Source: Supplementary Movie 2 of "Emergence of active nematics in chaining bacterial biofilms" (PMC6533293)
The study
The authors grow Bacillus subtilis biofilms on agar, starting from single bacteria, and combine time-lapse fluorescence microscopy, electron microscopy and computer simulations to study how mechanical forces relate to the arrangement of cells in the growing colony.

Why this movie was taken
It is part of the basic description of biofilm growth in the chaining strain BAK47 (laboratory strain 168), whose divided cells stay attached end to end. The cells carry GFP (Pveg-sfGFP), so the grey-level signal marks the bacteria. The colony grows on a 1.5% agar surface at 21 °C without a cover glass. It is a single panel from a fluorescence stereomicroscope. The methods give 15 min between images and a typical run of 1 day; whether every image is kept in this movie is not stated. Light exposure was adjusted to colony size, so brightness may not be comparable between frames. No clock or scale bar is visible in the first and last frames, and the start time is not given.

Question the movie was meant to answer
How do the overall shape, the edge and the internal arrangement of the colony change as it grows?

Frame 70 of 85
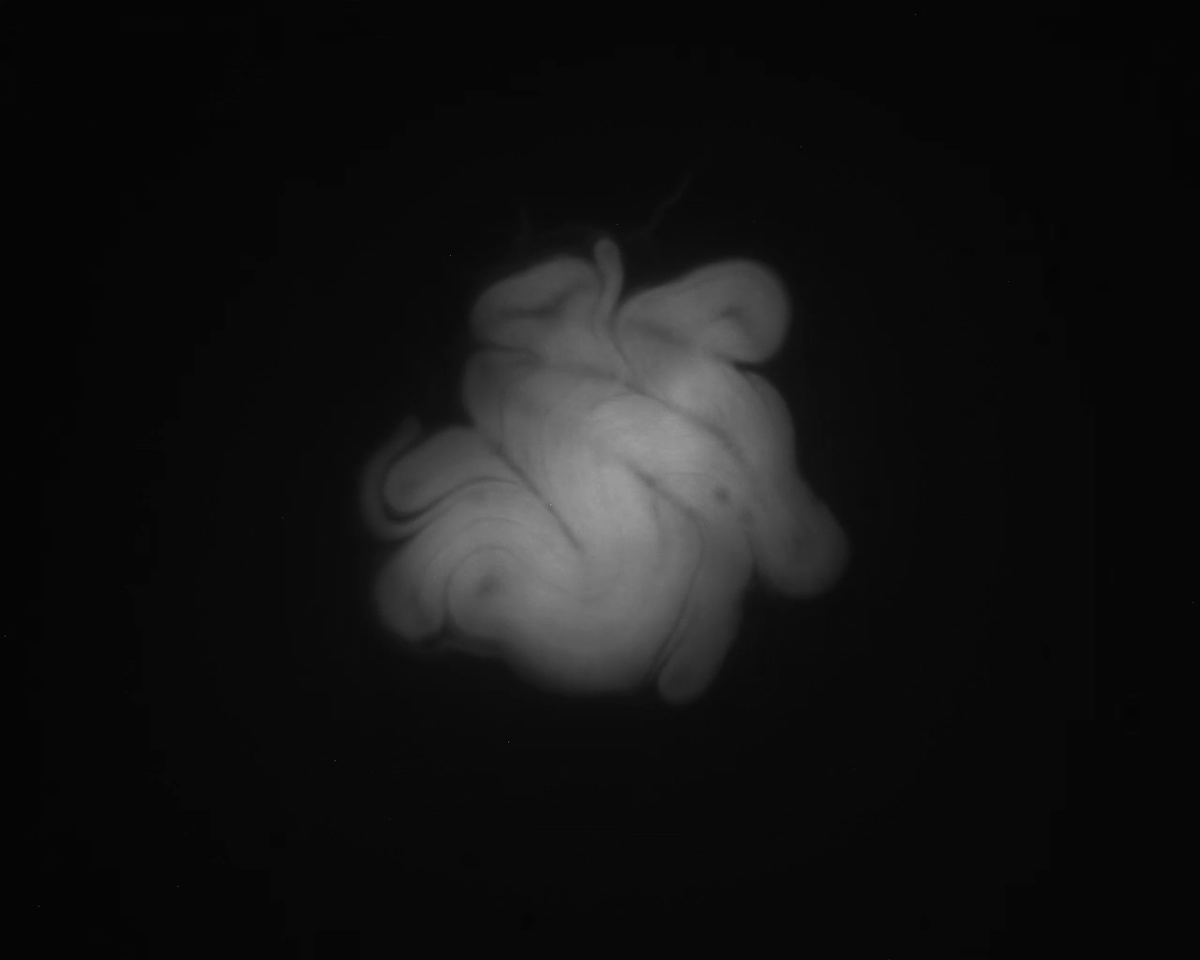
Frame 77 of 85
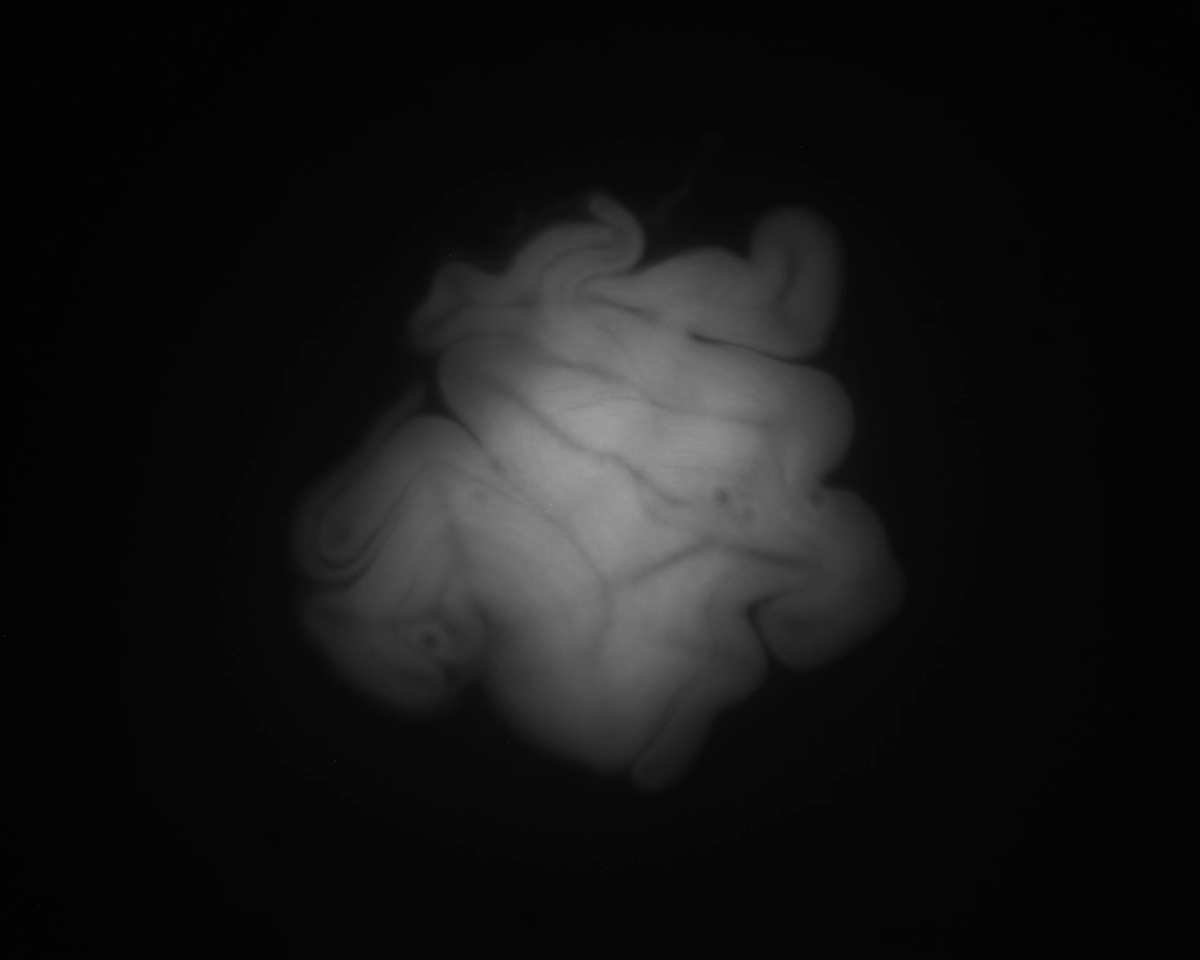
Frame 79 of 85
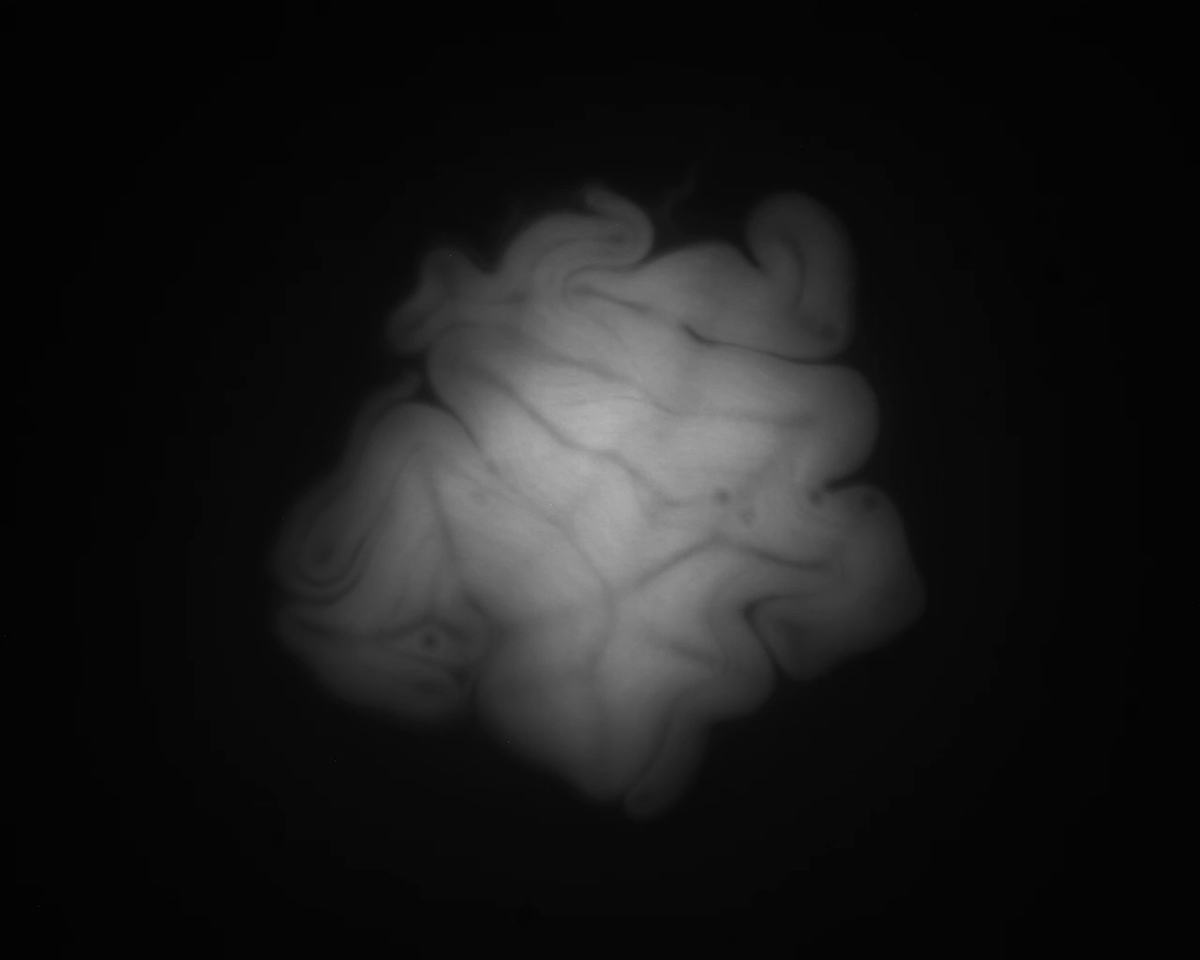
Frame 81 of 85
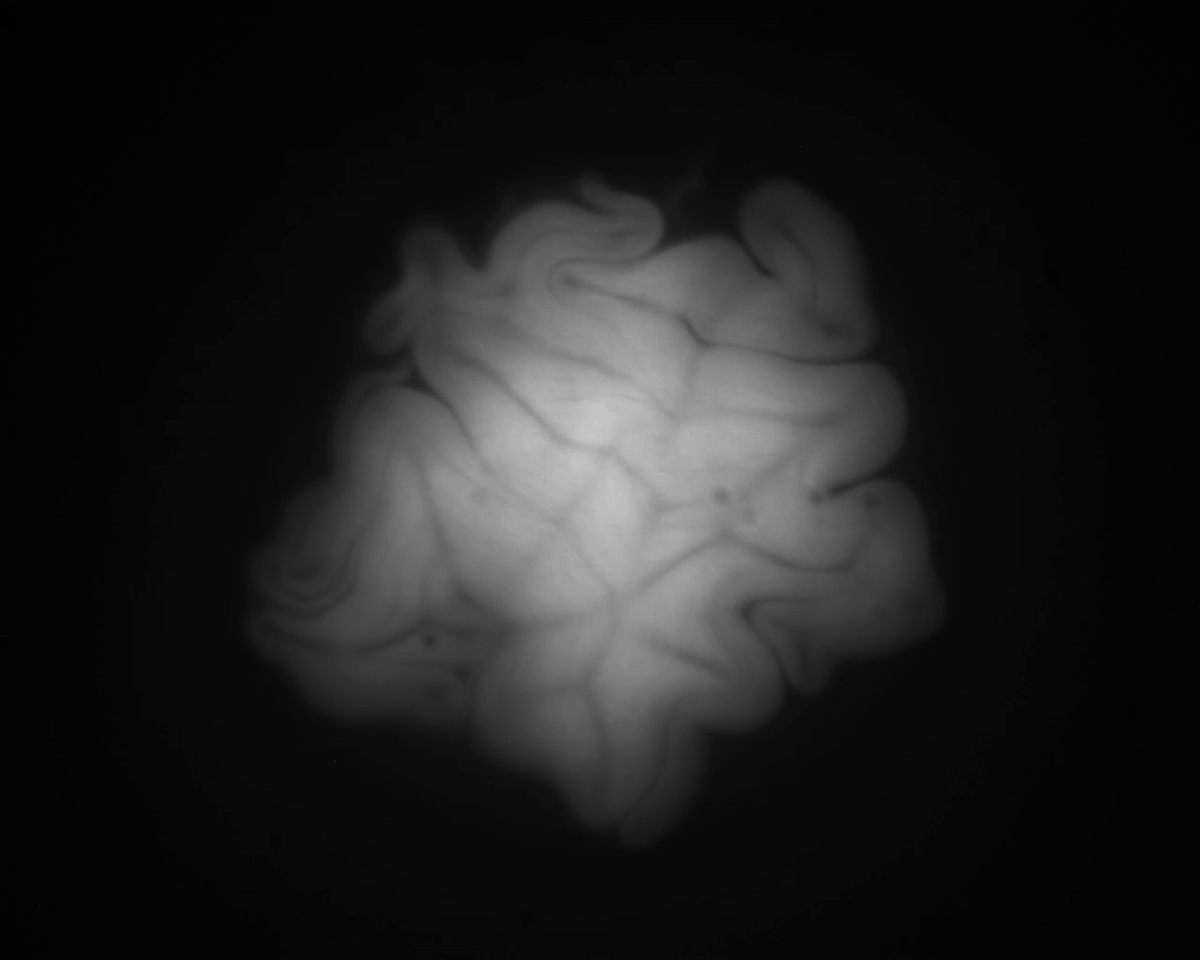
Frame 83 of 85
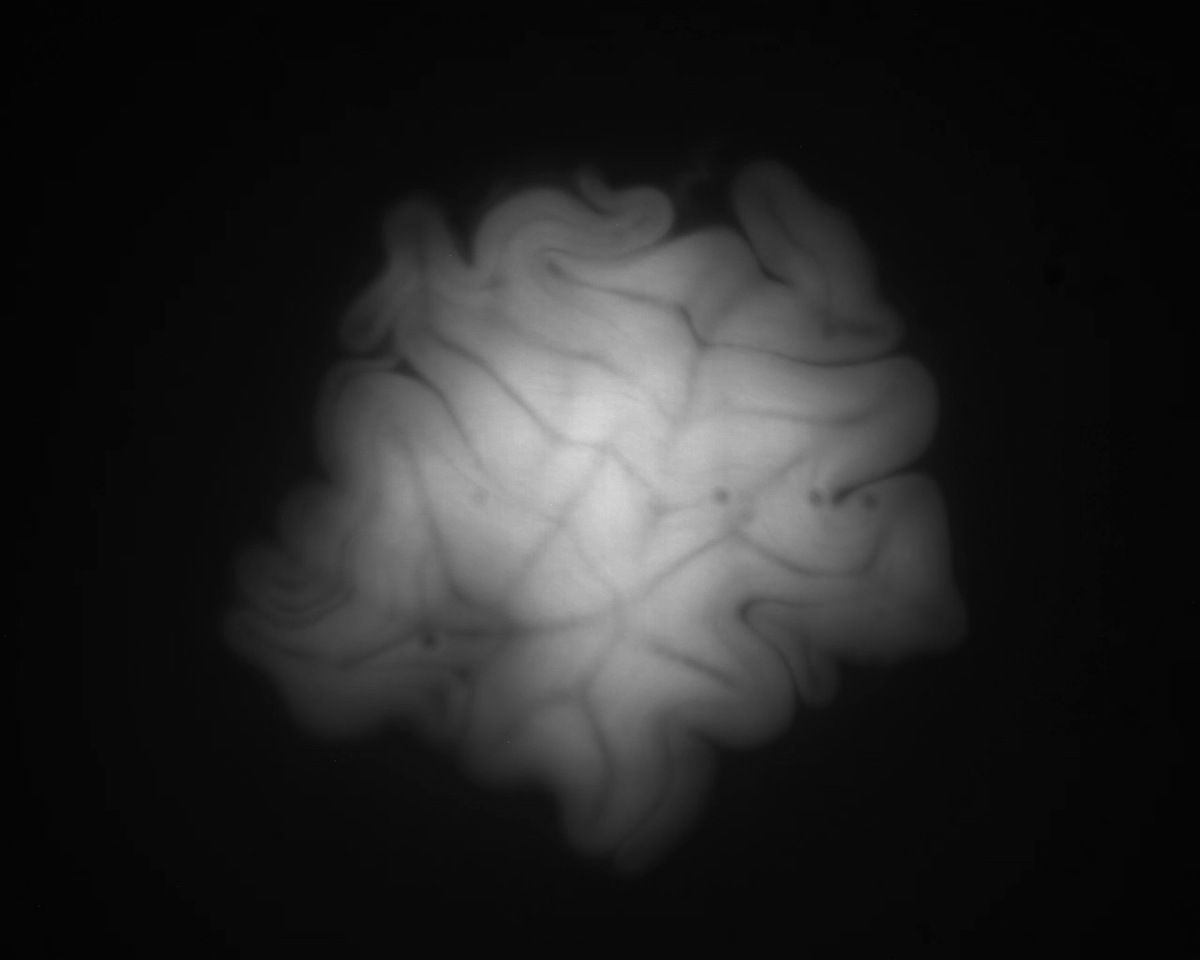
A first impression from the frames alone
Smooth bending gives way to straight creases that cut across aligned bundles. Until about frame 70 added length goes into rounded bends. From frames 73-77 a crease appears across the centre of the broad bend, sharpens and joins an older seam at a branched junction; later lines outline a diamond. These lines are much straighter than earlier seams, and at least one formed inside a bundle instead of where two lobes met. This resembles kink-band or chevron folding in confined layered materials, where bending becomes localised at hinges. A switch from smooth buckling to localised kinking is an inference; chains could instead tilt upward or form small ridges there.

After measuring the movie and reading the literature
Sharp dark fold lines in a bacterial colony
In one colony of end-to-end Bacillus chains, three of six late dark lines that were traced back appeared gradually where no line could be seen before; the paper already describes such lines as kink bands between domains.

Bacillus subtilis strain BAK47 grows as chains that stay joined, so the colony is a stack of filaments that lengthen, bend and fold. The first reader noticed straight dark creases crossing bent bundles late in Movie 2 and proposed a switch from smooth bending to kinking.

The weak point comes first. Kinking needs a line that starts in an unbroken bundle and across which the chains turn sharply. Of six lines examined, three pass the first test, one the second, and none both.

The lines themselves are real. They develop in the colony centre between about frames 71 and 85, meet at a junction and outline a diamond. Traced backwards by optical flow, three of six start at 1.0% brightness dip or less; the cleanest goes from 0.1% to 9.7% between frames 73 and 79. Crease-free random lines change by only -1.9 to +1.1% over those frames, and two of three old seams keep their dip under the same tracing. The other three lines already had a dip of 2.2-4.1% at frame 71, so an older seam is not excluded there.

The chains turn clearly at one line, in the left lobe, by 58-84 degrees. The cleanest new line shows only 10-12 degrees; elsewhere the streaks are too faint to separate from controls. Later lines are not measurably straighter than earlier ones, and there is no abrupt changeover. A second colony, Movie 3, has branched seams at smaller size.

Movie 4 resolves single chains, and there the dark seams are rows of arched chains parted along fold axes. SEM and the authors' simulation show the same. The non-chaining Movie 5 shows none, but its centre saturates. Opening of hinges as bends tighten is the best explanation, but for the central lines of Movie 2 it is inferred: chain paths, height and stress were not recorded, and tilt or lift-off near the junction remains possible.

The paper already reports the feature: 'sharp walls' seen as 'dark lines separating different domains', named kink bands and, where left by moving defects, attributed to differences in layer radius. Its figures of this colony stop near frame 70 or blur the centre. What remains is small: the gradual appearance of three lines where none could be measured before, in one colony. The first reader recognised a known feature correctly and added a switch that the measurements do not support.

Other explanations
1. Vertical lifting, tilting or layer overlap darkens the lines near the junction: about 20% as main cause, contribution quite possible. For: SEM and 3D simulation show lift-off at -1/2 defects, mostly central; D has almost no in-plane turn. Against: the lines are long and darker than the surroundings, while lifted structures in SEM are compact. No height data, so not excluded. 
2. Older seams lengthening or becoming visible: about 10-15% for the set; not excluded for A, B and C, which already dip 2.2-4.1% at f71, and C continues an older seam tip. Against for D, E, F: at most 1.0% at the earliest traced frame, while 2 of 3 old seams keep their dip under the same tracing. 
3. Distinct switch in mechanism at a critical stage: about 10%. Against: gradual dips, staggered starts, overlapping straightness; Movie 3 has branched seams by f38-46, at interior areas of about 50,000-93,000 px against about 115,000-130,000 px in Movie 2 (same magnification assumed); Movie 4 has such bands from its first frame. 
4. Imaging artefact (exposure steps, compression): <3%. The lines move with the tissue and persist over many frames.

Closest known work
Nearest: PMC6533293 (source; opened, read) - same strain, same bands, named kink bands, with a geometrical cause. Left as new: only that 3 of 6 traced lines in one colony start where no dip could be measured and deepen over several frames. 
PMC4403855 (opened, passages) - B. subtilis 'van Gogh bundles' of aligned chains fold into loops that drive migration; folding is the same, no kink walls in the passages read. 
PMC8963879 (opened, passages; shares the chaining-colony system) - radial order during inward growth; the passages found do not discuss kink bands. 
PMC13506060 (opened, passages) - chains in a liquid crystal buckle in sharply curved local arcs; single chains, not stacked bundles. 
Not opened, search abstracts only: PMC6180060 (E. coli colony as active nematic, non-chaining), PMC13325512, PMC6961083 and PMC12474967 (chevrons or kinks in non-living layered materials; analogy only).

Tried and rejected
Straightness before and after f70: overlapping, claim dropped (fixed threshold, few segments). Abrupt switch: rejected. Turn angle as a general proof of kinking: works at 1 of 6 lines; D came out against. Bisecting test: close in 1 frame of B only. Curvature before a line appears: not measured. Tracing control: 2 of 3 old seams retained, third fell to 2.0%. First versions of two scripts gave no output or an error and were rerun as 31-33.

